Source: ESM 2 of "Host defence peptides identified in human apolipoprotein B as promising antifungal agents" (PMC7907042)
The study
The authors test peptides derived from human apolipoprotein B, made recombinantly, on the yeast Candida albicans and the filamentous fungus Aspergillus niger, and ask how they act on fungal cells.

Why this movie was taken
It is the live-imaging part of the work on C. albicans (strain ATCC 10231). Cells in dilute yeast malt medium sit in a dish coated with concanavalin A and are given 10 µM of one peptide carrying a fluorescein label (5'-IAF-r(C)ApoBL Pro, green). The medium also contains 5 µM propidium iodide (red), a dye used here to report membrane damage, as it enters cells whose membrane is permeable. The authors think red spots outside the cells are probably dye aggregates in the medium. Single panel, confocal laser scanning microscope, 63× objective; the grey background appears to be transmitted light. The treatment is described as 30 min; the frame interval is not stated and no clock is printed. Scale bar 10.1 µm.

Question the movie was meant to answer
Where does the labelled peptide go on or in the cells over time, and does propidium iodide enter them, and if so when?

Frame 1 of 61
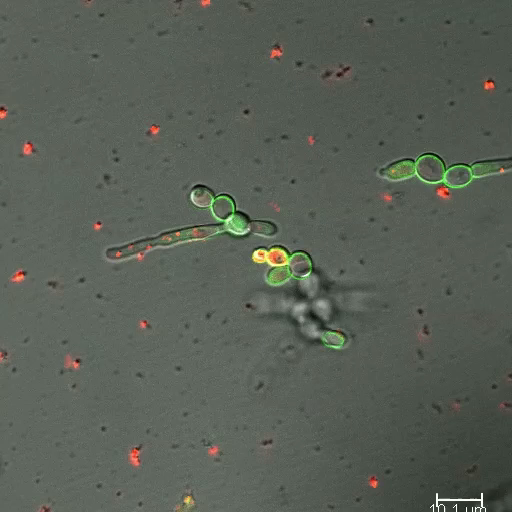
These are *Candida albicans* cells growing as round budding yeast and as elongated filaments, here held on lectin. Each cell has a wall of mannoproteins, glucans and chitin around an ergosterol-containing plasma membrane. Phosphate on the wall mannan makes the surface negative and affects how cationic antimicrobial peptides interact with it [PMC5681524], so a positively charged peptide such as this ApoB fragment should be drawn there. An intact membrane keeps out propidium iodide, which brightens on binding nucleic acids once it gets in. The experiment asks whether the peptide stays at the envelope, crosses it or breaches it.

The peptide has already bound: it outlines most in-focus yeast as a sharp rim, though light microscopy cannot separate wall from membrane. The outermost yeast above the long filament binds only about half as much. Several round cells have rims around dark interiors, so there the peptide is held outside the cytoplasm and the barrier still excludes the dye. Cells differ, however. One mother cell at the base of a filament and some elongated cells show peptide signal across the cell body, suggesting entry or surface label above or below focus. One small mother–bud pair is already filled with both peptide and propidium iodide, so its membrane is permeable; it may have been dead before treatment. The long filament contains mostly small propidium iodide spots, which could be internal or stuck aggregates, and a short diffuse patch near its base that may be dye inside.

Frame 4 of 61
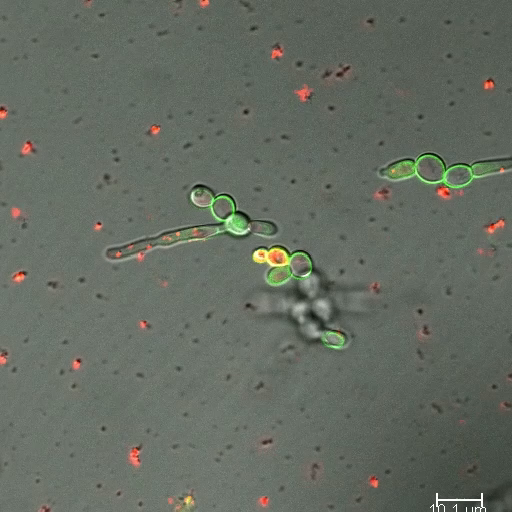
The cells are holding steady: the peptide stays at the envelope of the round yeast, and no further cell has become permeable. Rims are about as sharp and bright as before around interiors that still lack peptide and propidium iodide, so surface binding has probably approached a plateau, or is now changing too slowly to show over this interval. Binding alone has not yet opened these membranes. The mother–bud pair that was already permeable remains the only one filled with dye, and the cells with peptide across their bodies show no clear gain.

The propidium iodide spots along the filament, and the one in the elongated cell of the neighbouring chain, keep their places while some aggregates in the medium come and go. They are therefore held in or on the cells. That does not prove uptake, because other aggregates outside the cells are equally fixed, probably stuck to the coated dish. No filament tip visibly extends.

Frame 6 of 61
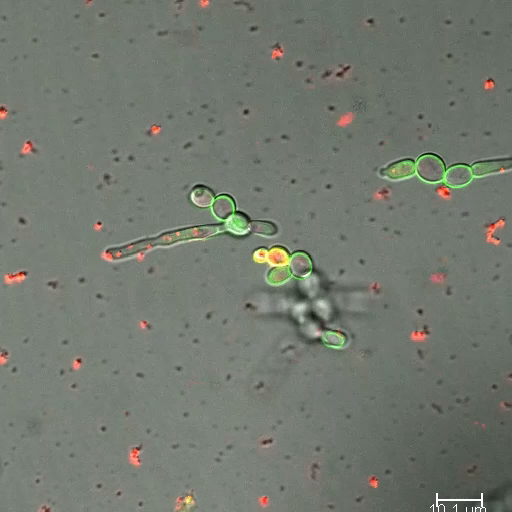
The envelopes of the round yeast are still holding: peptide stays concentrated at their rims, their interiors gain no clear propidium iodide, and no additional cell fills with dye. Rims that are already loaded and steady without filling argue against immediate, detergent-like lysis of these cells, though the interval in minutes and the time since the peptide was added are unknown. The mother–bud pair that was permeable from the start is taking up more peptide while its dye signal stays level. Its internal peptide sites were therefore not yet full, and peptide loads more slowly than the small dye.

The long filament gains a propidium iodide spot at its tip, but this is probably not the apex breaking open. The spot reaches beyond the cell outline, a loose speck lay a few micrometres from the tip one frame earlier, and the rest of the filament does not brighten; dye entering through a torn apex should spread through the cytoplasm and label the nucleus. An aggregate sticking to the wall fits better. The older spots along the filament are about 1 µm across and too numerous to be nuclei, since each *Candida* hyphal compartment normally has one, so they are not evidence of general permeabilization.

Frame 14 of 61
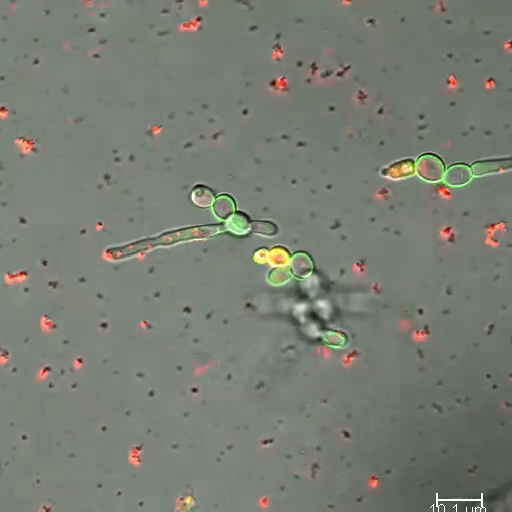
The first full membrane failure of the movie has now occurred: the elongated cell at the free end of the filament-bearing chain has lost its barrier and filled with propidium iodide. Its weak internal dye stayed level through frame 11, then rose about threefold between frames 12 and 14. A steady period followed by rapid filling suggests that the membrane crossed a damage threshold. Peptide changes less: it becomes patchy and brighter mainly toward the neighbouring cell, while its smooth rim becomes less distinct. Peptide probably enters through the damaged membrane and binds internal anionic material such as nucleic acids. This cell already showed peptide across its body, so earlier entry may have preceded failure.

The adjoining round cell began to leak first, at about frame 10. Faint propidium iodide appears in the half of its interior facing the elongated cell and grows through frame 14, while its peptide rim stays sharp and little peptide enters. The elongated cell was still only weakly stained then, so glare from it is unlikely to explain this. Here the small dye passes before the larger peptide. The small oval yeast beside the out-of-focus clump also starts to stain faintly from about frame 11. The other rimmed yeast do not gain dye, while the pair permeable from the start goes on loading peptide.

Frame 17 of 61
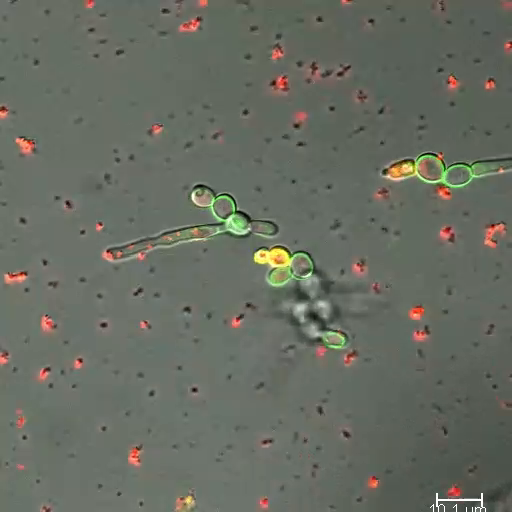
Full barrier loss stays confined to the elongated cell that failed. Its propidium iodide rises a little further and levels off, with patchy internal peptide, so dye entry and binding are probably approaching a plateau. It also keeps its shape: the wall still holds the cell together although the membrane no longer excludes dye.

The attached round cell has not followed but sits in a half-open state. The dye that had entered the side facing the failed cell stays at a steady faint level, its peptide rim remains sharp, and only a trace of peptide lies inside. A leak that starts and then holds suggests small defects that are limited or partly repaired, or scarce binding sites in the part of the cell reached. The difference between the two cells fits separate membranes, probably divided by a completed septum. The new dye spot on the round cell's outer edge is probably an aggregate that drifted in and stuck, since the interior does not brighten with it.

Elsewhere the outermost round yeast above the long filament, which carries only a weak peptide rim, begins to gain faint dye. The small oval yeast beside the clump also continues to stain slowly. No other cell fills.

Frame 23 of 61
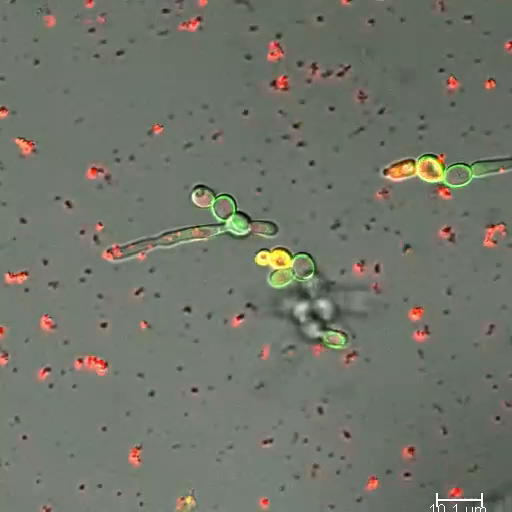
The round yeast beside the failed elongated cell has now lost its own barrier. It had carried faint propidium iodide in one half behind a sharp peptide rim through about frame 18; at frame 20 dye and peptide both jump, first in a band just inside the rim, and brighten further by frame 23. A slow dye leak therefore came before abrupt failure. Peptide inside was slight beforehand, so a large internal build-up of peptide is not a prerequisite; peptide probably floods in once the defects widen. The dye-poor centre suggests binding to cytoplasm around an organelle, perhaps the vacuole.

The delay behind its neighbour still favours separate membranes, and the next round yeast in the chain keeps its rim with only a trace of dye. Failure in neighbours could be coincidence or shared age or damage.

Slower leakage appears in the other group. The outermost round yeast above the long filament gains dye to about frame 19 and then holds. The short elongated cell beside the mother cell steps up at frames 20–21, and the patch near the filament's base brightens slightly. All stay far dimmer than the failed cells. The filament's new tip spot appears abruptly without general filling, again fitting a stuck aggregate.

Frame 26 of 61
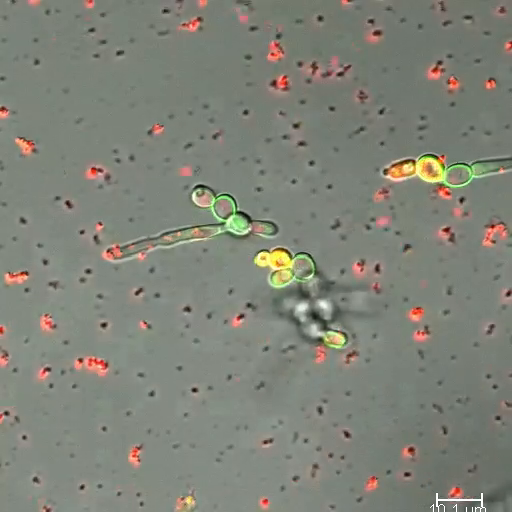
Permeabilization is now spreading through the population: two more cells are starting to lose their barrier, both outside the filament-bearing chain. The small oval yeast beside the out-of-focus clump had been staining slowly with propidium iodide behind a peptide rim. From about frame 24 its dye climbs faster, and peptide follows inside from frames 25–26, so leakage again comes before the larger molecule enters in quantity. The yeast touching the mother–bud pair that was permeable from the start already had diffuse peptide across its body, and its interior gains dye clearly at frame 26. Both remain dimmer than the earlier failures, so they are probably still filling.

Their separate locations make damage passing along a chain an unlikely sole cause. Cells probably reach their own thresholds at different times, perhaps because peptide load, age or wall structure differs. The other round neighbour of the permeable pair supports this, since it keeps a sharp rim with little dye. The next yeast in the chain also keeps its rim, with only a faint dye patch inside. The short elongated cell beside the filament's mother cell takes up a little more dye. The two cells that failed earlier keep their dye and shape, showing no sign of wall collapse.

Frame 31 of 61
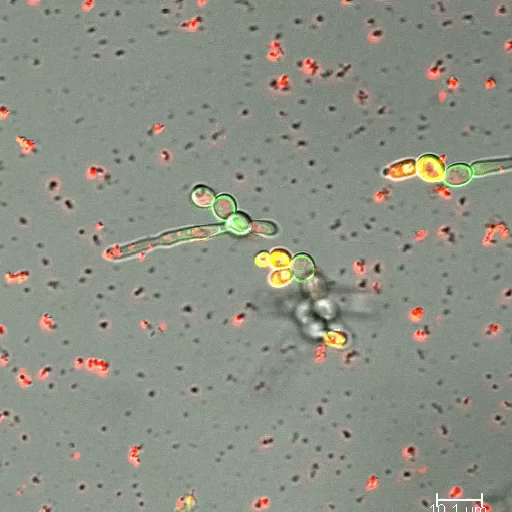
The two yeast that had begun leaking have now lost their barrier outright, but at different speeds. The yeast touching the already permeable pair fills mainly between frames 25 and 27 and then changes little. The oval yeast beside the clump, which had leaked dye slowly beforehand, climbs steadily through frame 31. Rapid entry after a lag still fits a membrane threshold in the first; in the oval yeast, leakage grades into failure. Signals in the brightest areas are near the display limit, so the apparent plateau may be partly clipped.

Their distinct peptide rims give way to uneven internal signal, with patches richer in propidium iodide. Peptide probably reaches new binding sites inside, while the dye marks nucleic acids, perhaps including the nucleus. The round yeast that failed earlier in the filament-bearing chain also gains peptide signal, suggesting that peptide goes on accumulating after the barrier is lost.

The other round neighbour of the permeable pair holds its rim and does not fill, despite contact with permeable cells, so contact alone is not enough over this interval. Faint dye is nevertheless visible at frame 31 inside several rimmed yeast, including the next yeast in the chain and the round yeast above the filament's mother cell. Video compression hides weak detail until this frame, so when that dye entered is uncertain.

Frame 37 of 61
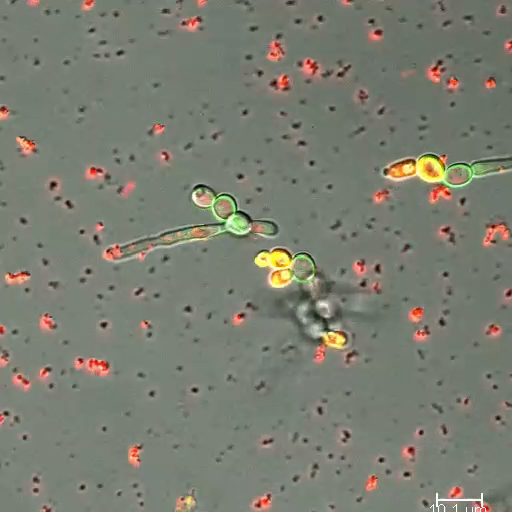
No further cell loses its barrier over this interval, so the run of failures has paused. The round neighbour of the permeable cells, the next yeast in the filament-bearing chain and the round yeast just above the filament's mother cell keep peptide at their rims, with faint, steady propidium iodide inside. The outermost round yeast of that group has a weaker rim but rather more dye, also steady. Weak surface binding has therefore not protected it from leakage. These cells share the same bath as the failed ones, so they probably differ in wall, membrane or physiological state, although some may simply fail later.

The mother cell at the base of the long filament is informative: it has shown peptide across its body since the start, yet has only a trace of dye. Either that peptide lies on the surface above or below focus, or entry without gross permeabilization is tolerated for a long time. A diffuse peptide signal is therefore a poor predictor of imminent failure. In the filament beside it, the diffuse dye patch near the base brightens from frame 36, suggesting limited leakage there.

The failed cells keep their dye, patchy peptide and outlines, with slow further gain in both signals. Their walls still hold, and internal sites are probably not yet fully loaded.

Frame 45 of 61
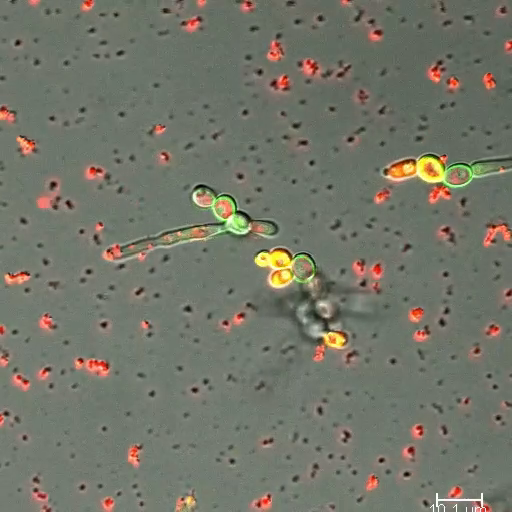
The round yeast just above the filament's mother cell is now leaking, and propidium iodide goes in well before peptide. Its dye roughly doubles within one or two frames, at frames 38–39, and then creeps up through frame 45, while peptide stays mainly in a sharp rim. A rounded zone inside it remains poor in dye, perhaps a vacuole whose own membrane still excludes it. The jump is abrupt, but it follows an earlier faint stain, as in the round yeast that failed in the other chain.

The dye probably leads because small or transient defects pass this small molecule while the larger peptide remains bound at the envelope. A focus shift alone would not easily double the dye in one cell within a frame, though the mother cell's peptide also looks more rim-like now.

Other cells gain dye more slowly. The outermost round yeast, the short elongated cell, the base of the long filament, the next yeast in the other chain and the round neighbour of the permeable cells all redden, too little to call failure. Leakage short of collapse therefore seems widespread. The mother cell also begins a slow rise. The failed cells retain their dye, peptide and shape, and the filament's tip does not extend.

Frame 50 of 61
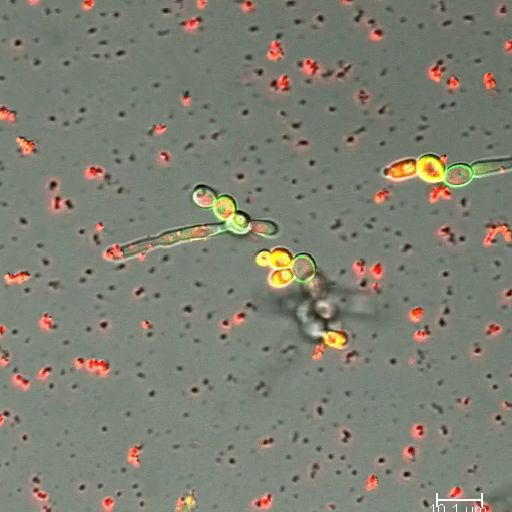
The round yeast just above the long filament's mother cell is now letting peptide in as well as dye. Its interior was stained mainly by propidium iodide through frame 45, then peptide signal more than doubles over frames 46–49, and the contrast between rim and interior falls. Dye first and peptide several frames later fits small membrane defects that widen or multiply until the larger peptide can pass, so the earlier leakage was probably a first stage of failure. The cell is still dimmer than those that failed earlier. Its rounded zone stays poor in dye although peptide signal appears over it.

The adjoining mother cell starts to fail as well. A rounded bright patch appears inside it from about frame 47, and propidium iodide nearly doubles by frame 50 while peptide rises only slightly. Its neighbours do not change in the same way, so focus alone is an unlikely cause.

The next yeast in the other chain and the round neighbour of the permeable cells keep their rims and hold at a faint, steady dye level; they leak little further over this interval. The long filament keeps its fixed spots and the diffuse patch near its base, which stops brightening, so dye has not spread along its whole length.

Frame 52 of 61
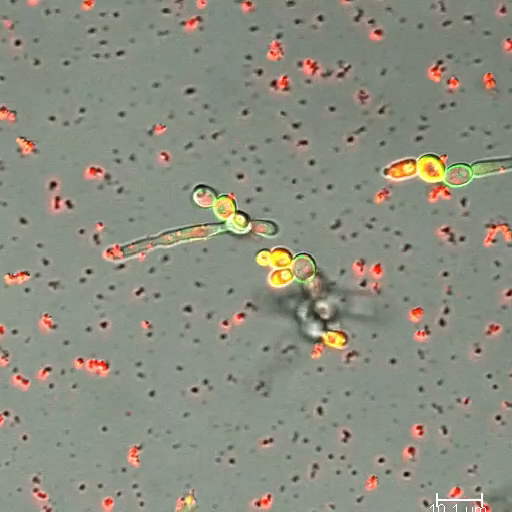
The mother cell at the base of the long filament goes on losing its barrier. The rounded patch inside it, where peptide and dye were already mixed at frame 50, takes on more propidium iodide through frames 51 and 52, while peptide does not visibly rise and most neighbours look the same. The cell has shown peptide signal across its body from the start, but much of that may lie on its surface, so it cannot be used to say that peptide entered first. What is visible now is dye entering, as in the adjoining round yeast. The patch may be nucleus or nucleic acid-rich cytoplasm, but no marker identifies it.

The long filament and the short elongated cell on the mother's other side hold their weaker dye and do not fill along with it, which fits separation by septa, though they could follow later. The adjoining round yeast shows little further gain; the dye spot that appears on its outer edge at frame 51 is probably a stuck aggregate. The round neighbour of the permeable cells keeps its rim, but the dye patch inside it brightens a little.

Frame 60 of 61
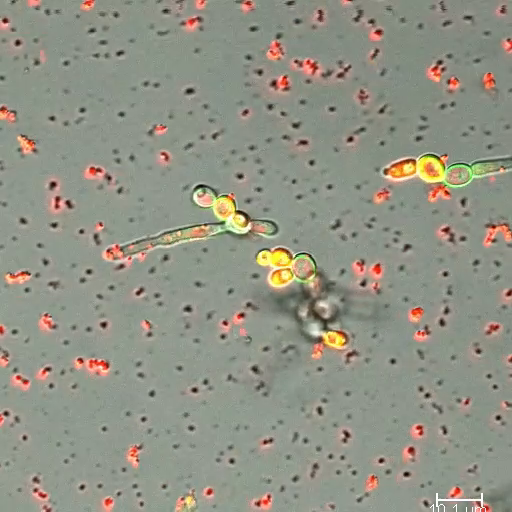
The two leaking cells at the base of the long filament move further toward full barrier loss, but gradually. In the round yeast above the mother cell, propidium iodide now enters the rounded zone that had excluded it, mostly over frames 52–55, while the cell's peptide changes little. If that zone is the vacuole, its membrane has probably also become permeable, so damage is no longer limited to the plasma membrane. The mother cell gains dye around its brighter patch until about frame 58 without a clear rise in peptide, strengthening the case that its membrane is failing. Both cells remain dimmer than the earliest failures.

The long filament, the short elongated cell and the outermost round yeast of this group keep weak internal dye but do not fill along with them, so damage still appears to be set cell by cell. The round neighbour of the permeable cells takes up a little more dye at frames 52–53 and then holds, and the next yeast in the other chain stays at a faint level; both keep peptide mainly at their rims. Heavy surface binding is therefore not sufficient for full failure within this recording. The failed cells keep their shape, so permeabilization has not been followed by visible wall collapse.

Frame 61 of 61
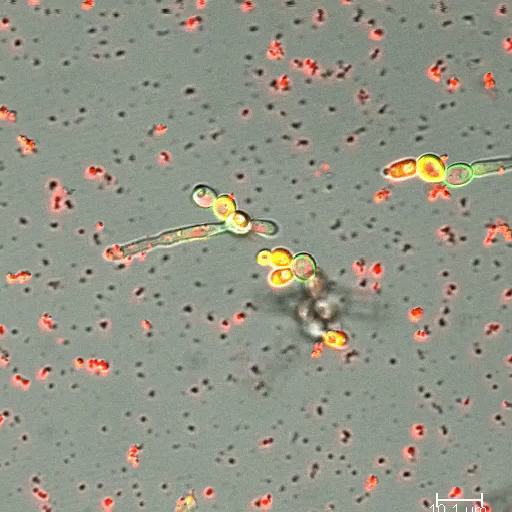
The cells do not visibly change their state over this last step. The two leaking cells at the base of the long filament keep mixed peptide and propidium iodide signal, and the earlier failures remain filled and intact in outline. The round neighbour of the permeable cells and the next yeast in the other chain still hold peptide mainly at their rims, but both now carry dye inside, patchy and clearer in the first. The filament's base, the short elongated cell and the outermost round yeast also have weakly stained interiors. Limited leakage is thus present in nearly every in-focus cell, although these are not filled like the failed ones.

Overall, peptide binds the envelope first, and barrier loss follows after a long, cell-specific delay. In several cells a slow dye leak comes first, then dye rises sharply, with peptide entering at the same time or later. That fits accumulating membrane damage with defects that grow, but without untreated cells here, stress from imaging or the dye cannot be excluded.

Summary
*Candida albicans* keeps propidium iodide out with its plasma membrane, while the wall outside holds the cell's shape. The movie has no clock, so times are frame numbers within a treatment described as 30 min. At frame 1 the peptide already rims most in-focus yeast, probably drawn to anionic wall and membrane components, and one mother–bud pair is already permeable; that pair goes on loading peptide until about frame 24. Other cells then fail separately: an elongated cell at frames 12–14, its round neighbour at frame 20 after a faint dye leak from about frame 10, an oval yeast that leaks slowly from about frame 11 and fills at frames 24–31, and a yeast beside the permeable pair at frames 25–27. At the base of the long filament, the round yeast gains dye sharply at frame 38 and peptide at frames 46–49, and the mother cell gains dye slowly from about frame 38 and faster at frames 46–51. A slow leak followed by a sharp rise suggests small defects that grow past a threshold. Other cells, including two strongly rimmed yeast, stain only weakly by frame 61. Failed cells keep their outlines, so the wall outlasts the membrane barrier.

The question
The movie answers this partly. Peptide sits first at the envelope, and its rim is steady from the first frames. It appears inside in quantity only as cells become permeable (frames 13–14, 20–23, 25–31 and 46–49). Propidium iodide does enter: six cells gain it strongly between about frame 10 and the end, in addition to the pair already filled. Entry is unsynchronized and often has two stages, with dye leading peptide in three round or oval yeast. Nearly all remaining in-focus cells gain weak dye, but do not fill.

The images cannot separate wall from membrane or identify internal targets. Peptide seen across some cell bodies at frame 1 may be internal or out-of-focus surface label. The brightest signals are clipped and compression blurs the timing of faint changes. The interval is unknown, and no untreated or peptide-free cells are shown, so neither minutes nor cause can be established from this movie alone.

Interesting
The long filament's tip does not extend, although only a patch near its base gains diffuse dye. Growth may stop before gross permeabilization, or the dish may not support growth; my confidence in arrest by peptide is low. Compare tip extension with and without peptide under the same illumination.

Dye leads peptide in the round yeast above the mother cell, in the round yeast of the other chain and in the oval yeast. With histatin 5, peptide and propidium iodide enter *Candida* together from a single surface site [PMC2568956]; with PuroA, labelled peptide reaches the nucleus within a minute and propidium iodide enters only 25–45 minutes later [PMC5333355]. The order here differs from both, as if defects first pass only small molecules. Confidence is moderate; Z-stacks with separate channels and inert dyes of graded size would test it. In the round yeast above the mother cell, a rounded zone excludes dye until frames 52–55, perhaps a vacuole that fails after the plasma membrane. A vacuole marker would test this.

The outermost round yeast binds about half as much peptide as the others yet leaks more dye than two strongly rimmed yeast that hold out. Visible rim signal therefore predicts damage poorly, and wall structure or age may set tolerance. Confidence is low with so few cells; measure initial rim signal against failure time in many cells, including wall mannan mutants.

